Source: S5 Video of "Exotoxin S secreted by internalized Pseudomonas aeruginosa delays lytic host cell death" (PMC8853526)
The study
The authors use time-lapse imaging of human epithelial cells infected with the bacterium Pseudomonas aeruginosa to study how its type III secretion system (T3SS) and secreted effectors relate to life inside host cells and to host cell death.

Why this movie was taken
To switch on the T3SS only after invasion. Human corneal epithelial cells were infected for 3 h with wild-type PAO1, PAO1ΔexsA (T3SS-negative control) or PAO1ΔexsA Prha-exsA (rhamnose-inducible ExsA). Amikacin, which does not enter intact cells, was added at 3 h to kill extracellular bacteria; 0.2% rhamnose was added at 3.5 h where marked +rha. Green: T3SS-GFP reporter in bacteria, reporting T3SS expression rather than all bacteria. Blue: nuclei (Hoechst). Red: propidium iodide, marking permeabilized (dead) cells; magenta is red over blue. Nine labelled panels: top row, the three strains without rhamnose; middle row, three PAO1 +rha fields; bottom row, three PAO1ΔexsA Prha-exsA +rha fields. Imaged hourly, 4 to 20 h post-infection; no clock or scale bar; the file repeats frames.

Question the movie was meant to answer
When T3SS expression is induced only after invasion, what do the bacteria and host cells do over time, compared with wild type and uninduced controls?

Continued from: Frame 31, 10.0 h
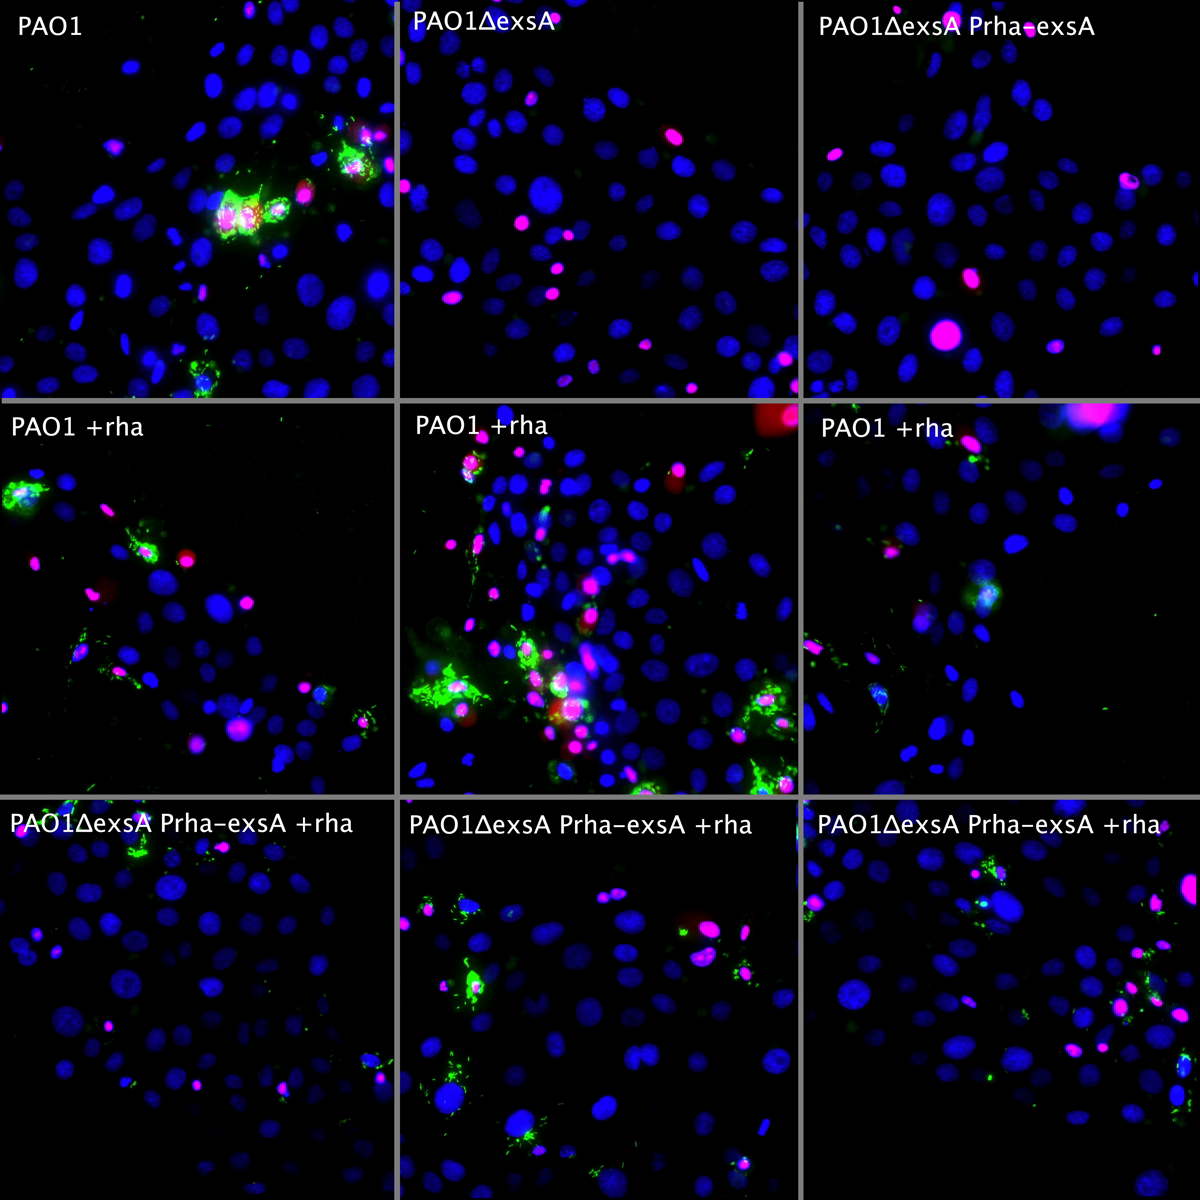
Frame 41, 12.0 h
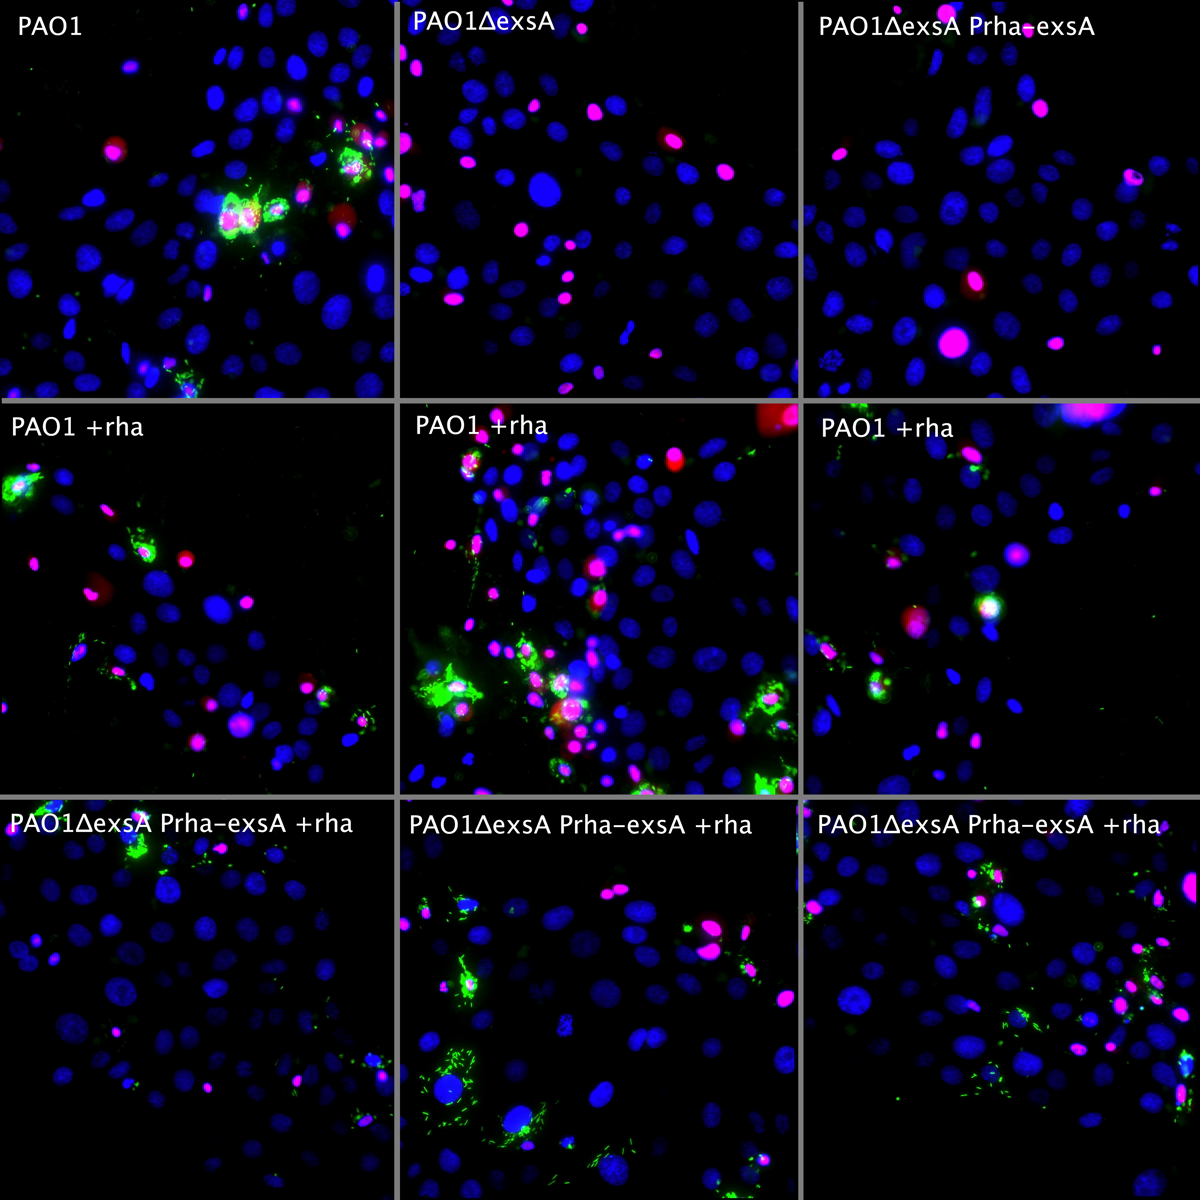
Rhamnose-induced bacteria are now colonizing living hosts widely. In the middle inducible field, individual T3SS-GFP rods multiply around two large lower nuclei and spread around a third near the bottom, yet all three exclude propidium iodide; the reporter around the most heavily occupied one nearly triples in two hours. In the right field, rods appear around several intact nuclei. This scattered pattern fits growth in the cytosol better than in a tight vacuole, though late activation could add to the counts.

Reporter around the long-dead PAO1 cluster has stopped rising and falls slightly, consistent with amikacin entering once membranes fail. In the right PAO1 +rha field, two infected hosts round up around their rods; the upper nucleus becomes strongly dye-positive by 11 h and the lower one starts to admit dye.

ΔexsA gains several more rod-free dead cells, the uninduced strain at least one, strengthening the case for T3SS-independent death. Survivors still cycle: a ΔexsA nucleus condenses, then elongates into two lobes, probably anaphase, and chromosomes condense in a rod-free cell of the middle induced field. Host death is therefore cell by cell, not collapse of the whole culture.

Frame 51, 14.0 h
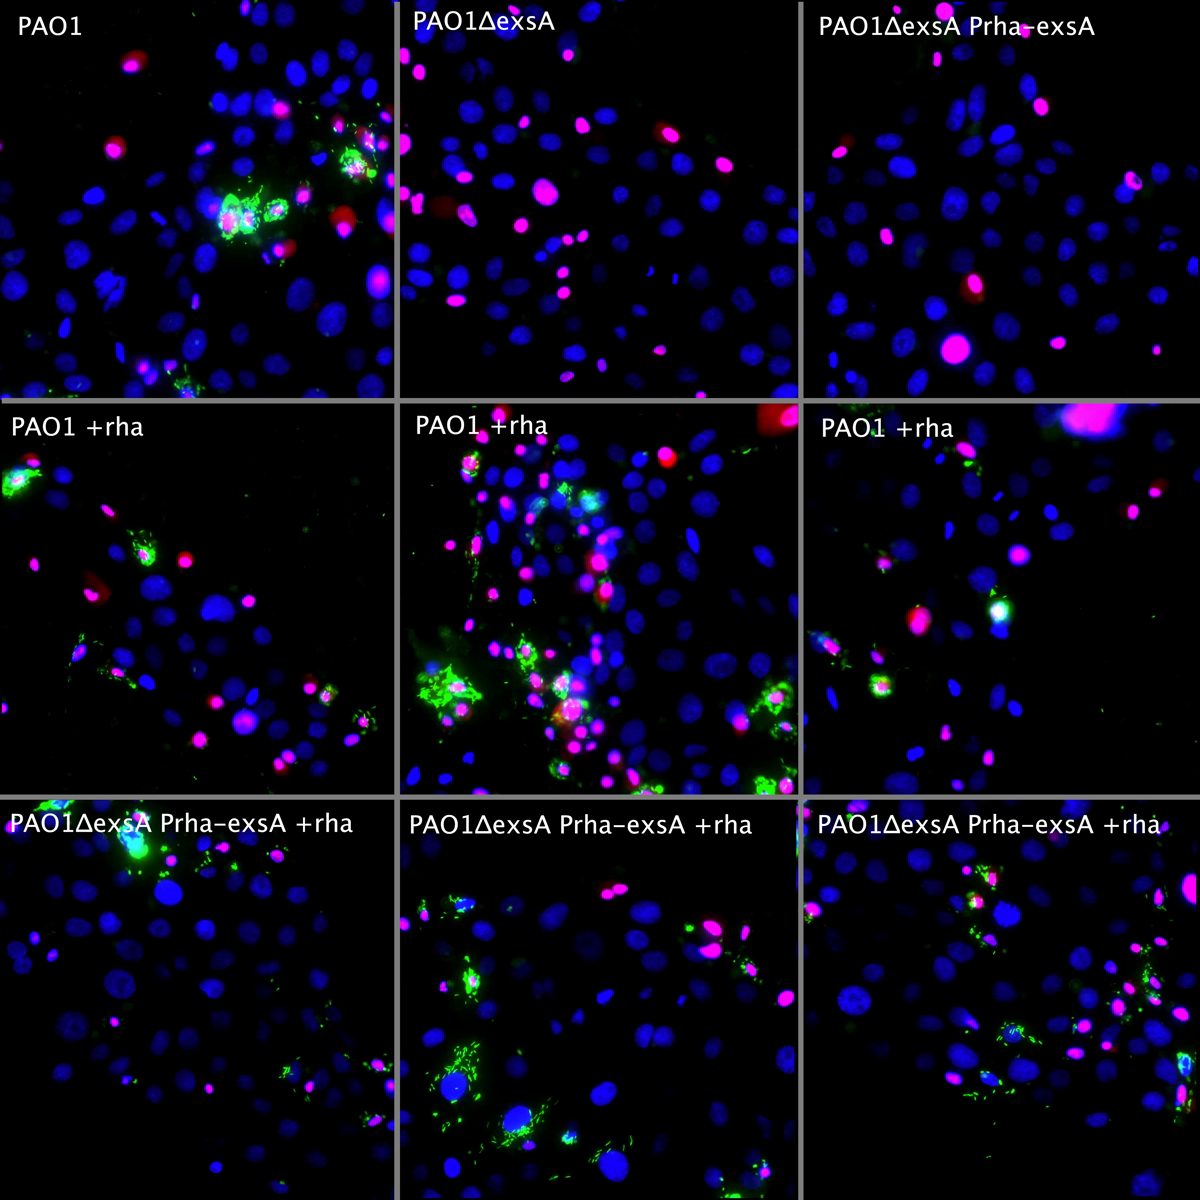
Rhamnose-induced bacteria are still occupying living hosts, but their expansion is slowing in two of three fields. The two large lower nuclei in the middle inducible field still exclude propidium iodide after hours among T3SS-GFP rods. Reporter around the left one, which had nearly tripled over the previous two hours, now gains only about a fifth, and its rods gather toward one side, probably from cytoplasmic rearrangement. In the left field reporter still doubles, largely in a heavily loaded host that rounds up at 14 h; an infected wild-type host in the middle PAO1 +rha field does likewise. Rounding suggests loss of adhesion: ExoS and ExoT are known to disrupt host actin.

Death without T3SS continues. In ΔexsA, a large nucleus that had long excluded the dye admits it by 13 h, and others follow; the uninduced strain gains at least two. Rod-free PAO1 cells die too, so the strains do not separate simply by death.

Survivors divide in both settings. The ΔexsA anaphase pair separates and another appears, while in the middle induced field rod-free cells line up their chromosomes at 13 h and become daughter pairs at 14 h. Infection of a few hosts leaves neighbours able to complete mitosis.

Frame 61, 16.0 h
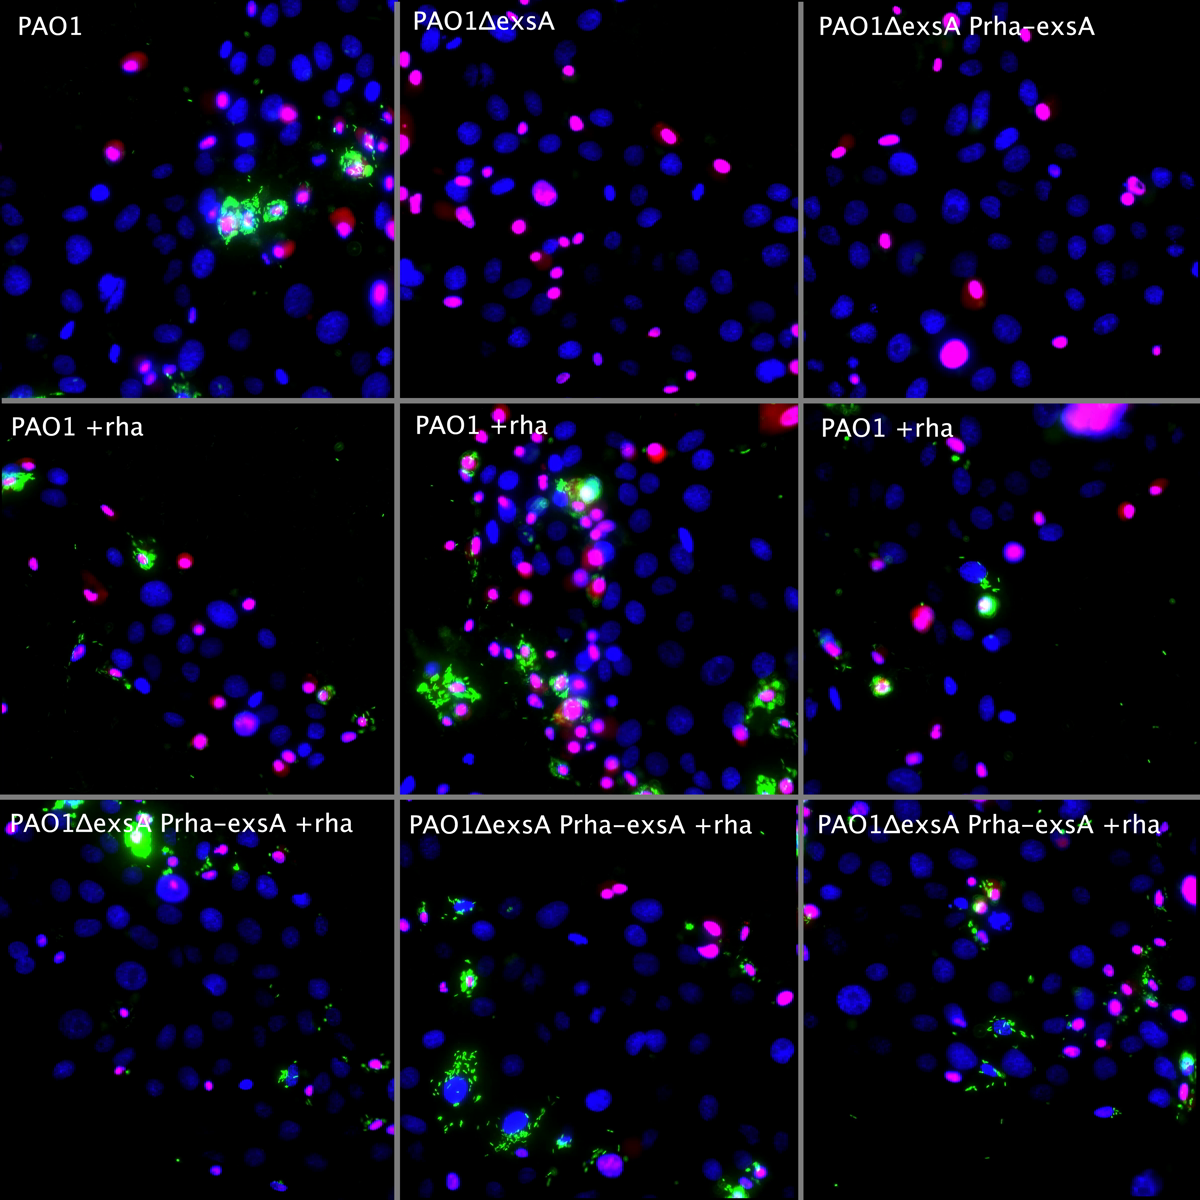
Rhamnose-induced bacteria have now outlasted the tolerance of more hosts. In the middle inducible field, the third lower nucleus, which excluded propidium iodide at 12 and 14 h despite nearby T3SS-GFP rods, admits it by 15 h. Its two neighbours have similarly large nuclei and carry more visible rods yet remain intact, so neither bacterial load nor nuclear size alone sets the time of death. In the left field, the packed host contracts into an intense GFP-filled ball, its nucleus fills with dye by 16 h, and a large nucleus next to it begins to admit dye.

Wild-type hosts follow a similar course. The rounded cell in the middle PAO1 +rha field becomes dye-positive by 16 h, and at least two nuclei touching it fail within the same hour, perhaps because damage or bacteria spread from it. In the right field, more rods appear between the rounded dead host and its intact neighbour, possibly released bacteria or late activation.

Reporter-free death continues in ΔexsA, the uninduced strain and PAO1. The second ΔexsA anaphase pair loses its compact chromosomes, consistent with mitotic exit, and further rod-free cells divide in the middle induced field.

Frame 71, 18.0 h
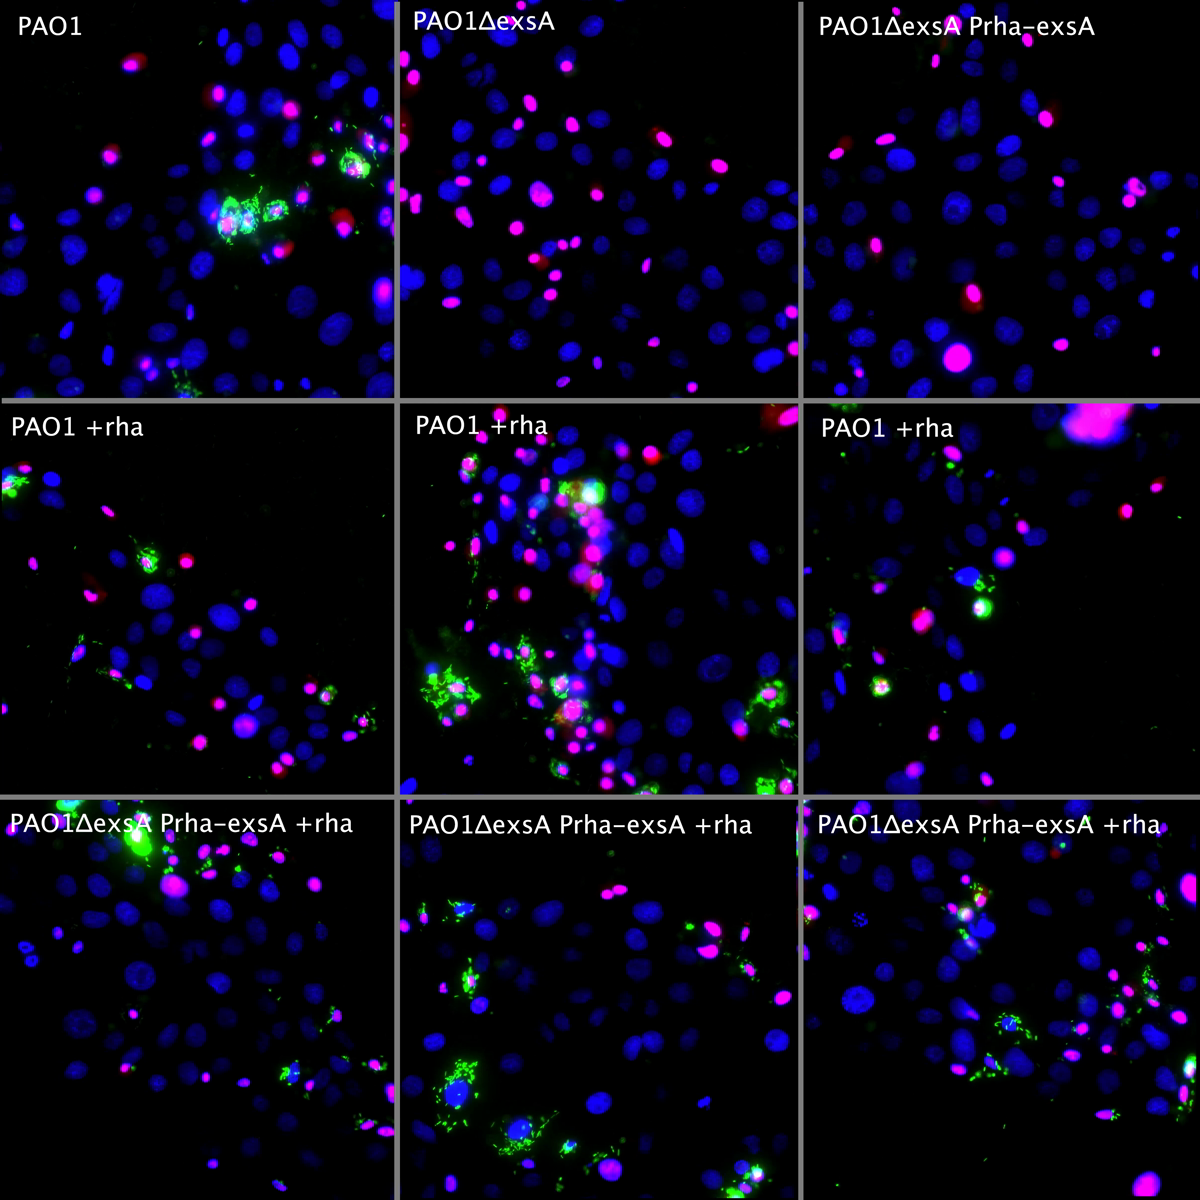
Death now clusters around a packed induced host, while other long-occupied hosts hold out. In the left inducible field, the large nucleus next to the GFP-filled ball is fully dye-positive by 17 h, and at least two more nuclei among the nearby rod groups fail by 18 h; dead nuclei in that field about double in two hours. Damage or bacteria spreading from the dying host may matter, but in the right field a large nucleus with no rods around it also dies.

In the middle inducible field, the left large nucleus and its partner still exclude propidium iodide after about nine hours among rods. Reporter around the left one is now flat as its rods compact to one side, so the bacteria are holding rather than expanding. In the right field, one occupied nucleus has shrunk and takes faint dye while its rod-ringed neighbour excludes it.

Reporter around the long-dead PAO1 cluster has fallen about a fifth from its 9 h peak, and around the first dead induced host by half, while the living host in that same field holds steady. Focus is therefore an unlikely cause; dead bacteria that no longer replace GFP, probably killed by entering amikacin, fit better.

ΔexsA gains at least two rod-free dead cells and the uninduced strain one.

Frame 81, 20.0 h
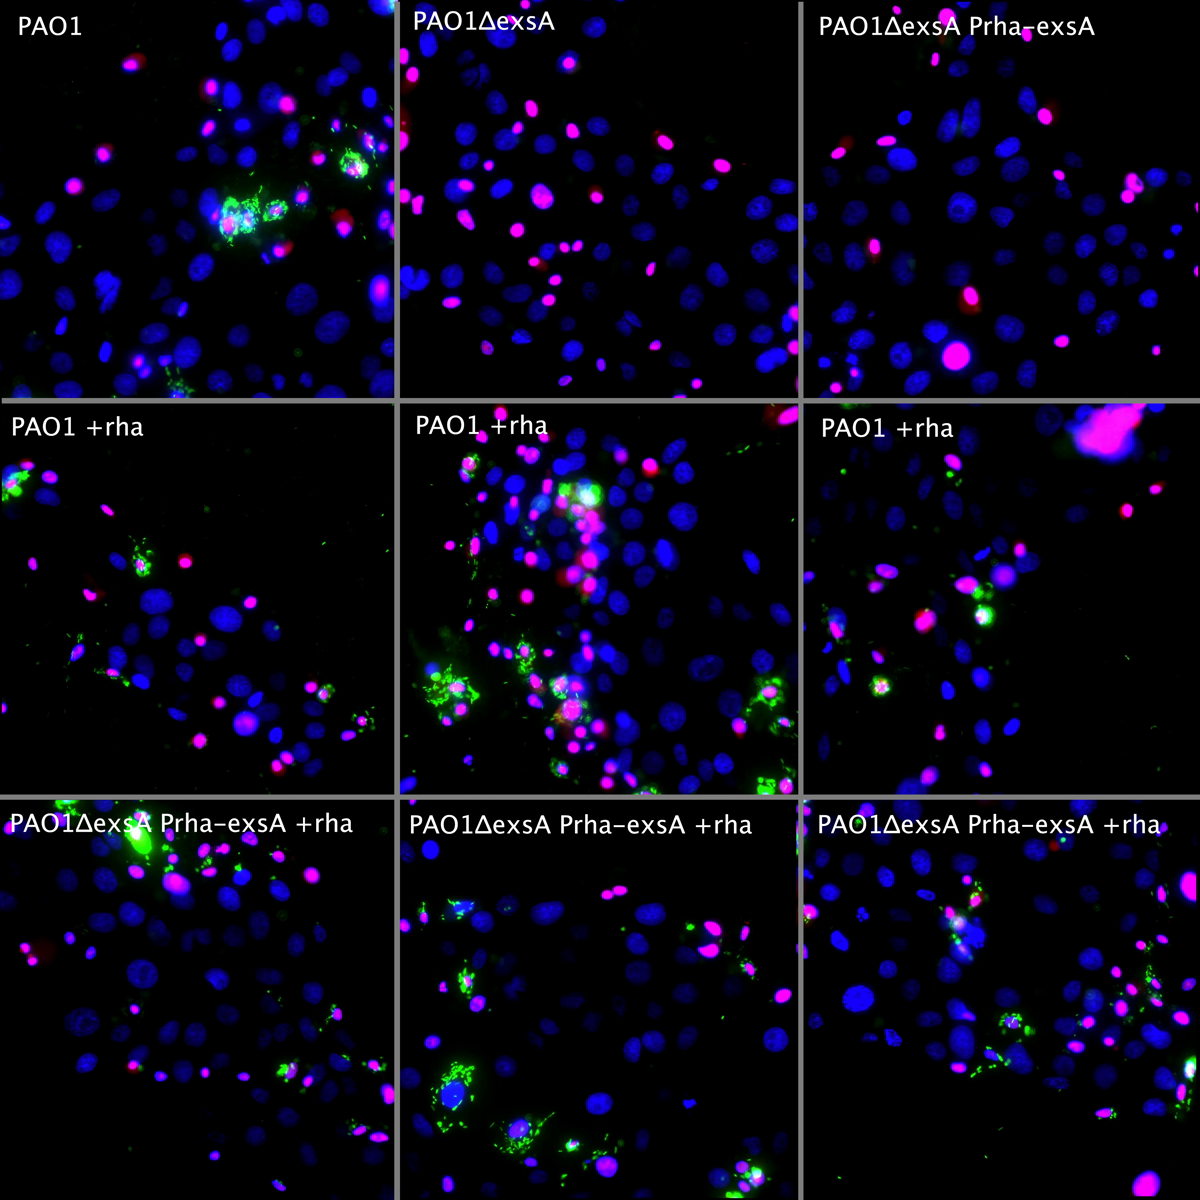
Late induction has restored the wild-type pattern of T3SS-on bacteria inside host cells, and several long-occupied hosts are now failing. In the middle inducible field, the left large nucleus still excludes propidium iodide among T3SS-GFP rods after about eleven hours, while its partner, whose nucleus has shrunk by about 40% since 15 h, now admits dye. A rod-associated nucleus in the left field and one in the right also turn dye-positive by 20 h, after many hours of occupation.

Wild-type hosts behave alike: in the right PAO1 +rha field, the intact nucleus beside the rounded host becomes permeable by 19 h, after hours near rods. Reporter around the old PAO1 cluster dims further, making bacterial loss more plausible.

Rod-free death persists, including a pair of small nuclei in the left induced field and one in the uninduced strain. By now roughly 30% of nuclei are dye-positive in each induced field, against about a third in ΔexsA, a fifth in the uninduced field and 30 to 45% in PAO1 +rha. T3SS expression clearly separates visible bacterial occupancy, but not simply host life from death.

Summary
*P. aeruginosa* survives inside corneal epithelial cells after amikacin, and its T3SS state shapes how it lives there. Wild-type PAO1 already showed sparse T3SS-GFP rods at 4 h. By 7 to 8 h rods packed a few hosts, many of which then admitted propidium iodide within an hour or two. Rhamnose-induced bacteria were dark at 4 and 5 h, appeared around nuclei by 6 h, and spread to more hosts from 8 to 12 h. This lag fits the time needed to deliver rhamnose, make ExsA and mature GFP. Their rods spread through living hosts, probably in the cytosol. The first heavily occupied induced host failed by 7 h, whereas others stayed intact for many hours. From about 13 h expansion slowed in most induced hosts, some loaded hosts rounded, and hosts failed singly or in small clusters to 20 h. ΔexsA and the uninduced strain showed no rods, yet their hosts died steadily, while rod-free survivors divided in both ΔexsA and induced fields.

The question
Bacteria induced after invasion switch on the T3SS inside hosts and come to resemble wild type, with scattered rods filling some living cells before membranes fail. The 6 to 12 h frames show the onset and spread, and 20 h shows both persistent and failing hosts, against rod-free uninduced controls. The movie answers the bacterial part fairly clearly and the host part only partly. T3SS-negative bacteria are invisible, there is no vacuole marker, and replication cannot be separated from delayed reporter activation. By 20 h roughly 30% of nuclei were dye-positive in each induced field, about a third in ΔexsA, a fifth in the single uninduced field and 30 to 45% in PAO1 +rha. These ranges overlap, and without uninfected controls or replicate control fields the movie cannot show whether late induction delays or hastens death. Death without a T3SS agrees with other work, in which ΔexsA bacteria inside corneal cells kill at a rate similar to wild type, with host caspase-4 involved [PMC10597407].

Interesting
Host tolerance does not follow visible load. In the middle inducible field, one host becomes permeable within an hour of filling with rods, a second large nucleus excludes propidium iodide from 9 to 20 h among many rods, and a less loaded neighbour of similar nuclear size admits it by 15 h. Effector dose or host state may matter. The contrast is clear, but in few cells; live tracking of load and effector delivery in many hosts would test it.

A few hosts carry most of the reporter. This could reflect a bistable T3SS switch, which is known in this bacterium [PMC5930308], unequal entry, or escape into the cytosol by a few founders. The pattern is clear, the cause uncertain; a constitutive fluorophore combined with the reporter and a vacuole marker would separate these.

Reporter falls once hosts die. Around the PAO1 cluster it peaks at 9 h and loses about 30% by 20 h; around the first dead induced host it more than halves, while a living host in the same field holds its signal. Hosts that admit dye in a companion PAO1 movie of this study mostly decline in the same way. Membrane failure may admit amikacin and end the niche. I am fairly sure of the decline and less sure of the cause, since bleaching of GFP that dead bacteria cannot replace would look similar; washing out amikacin and plating bacteria would test it.

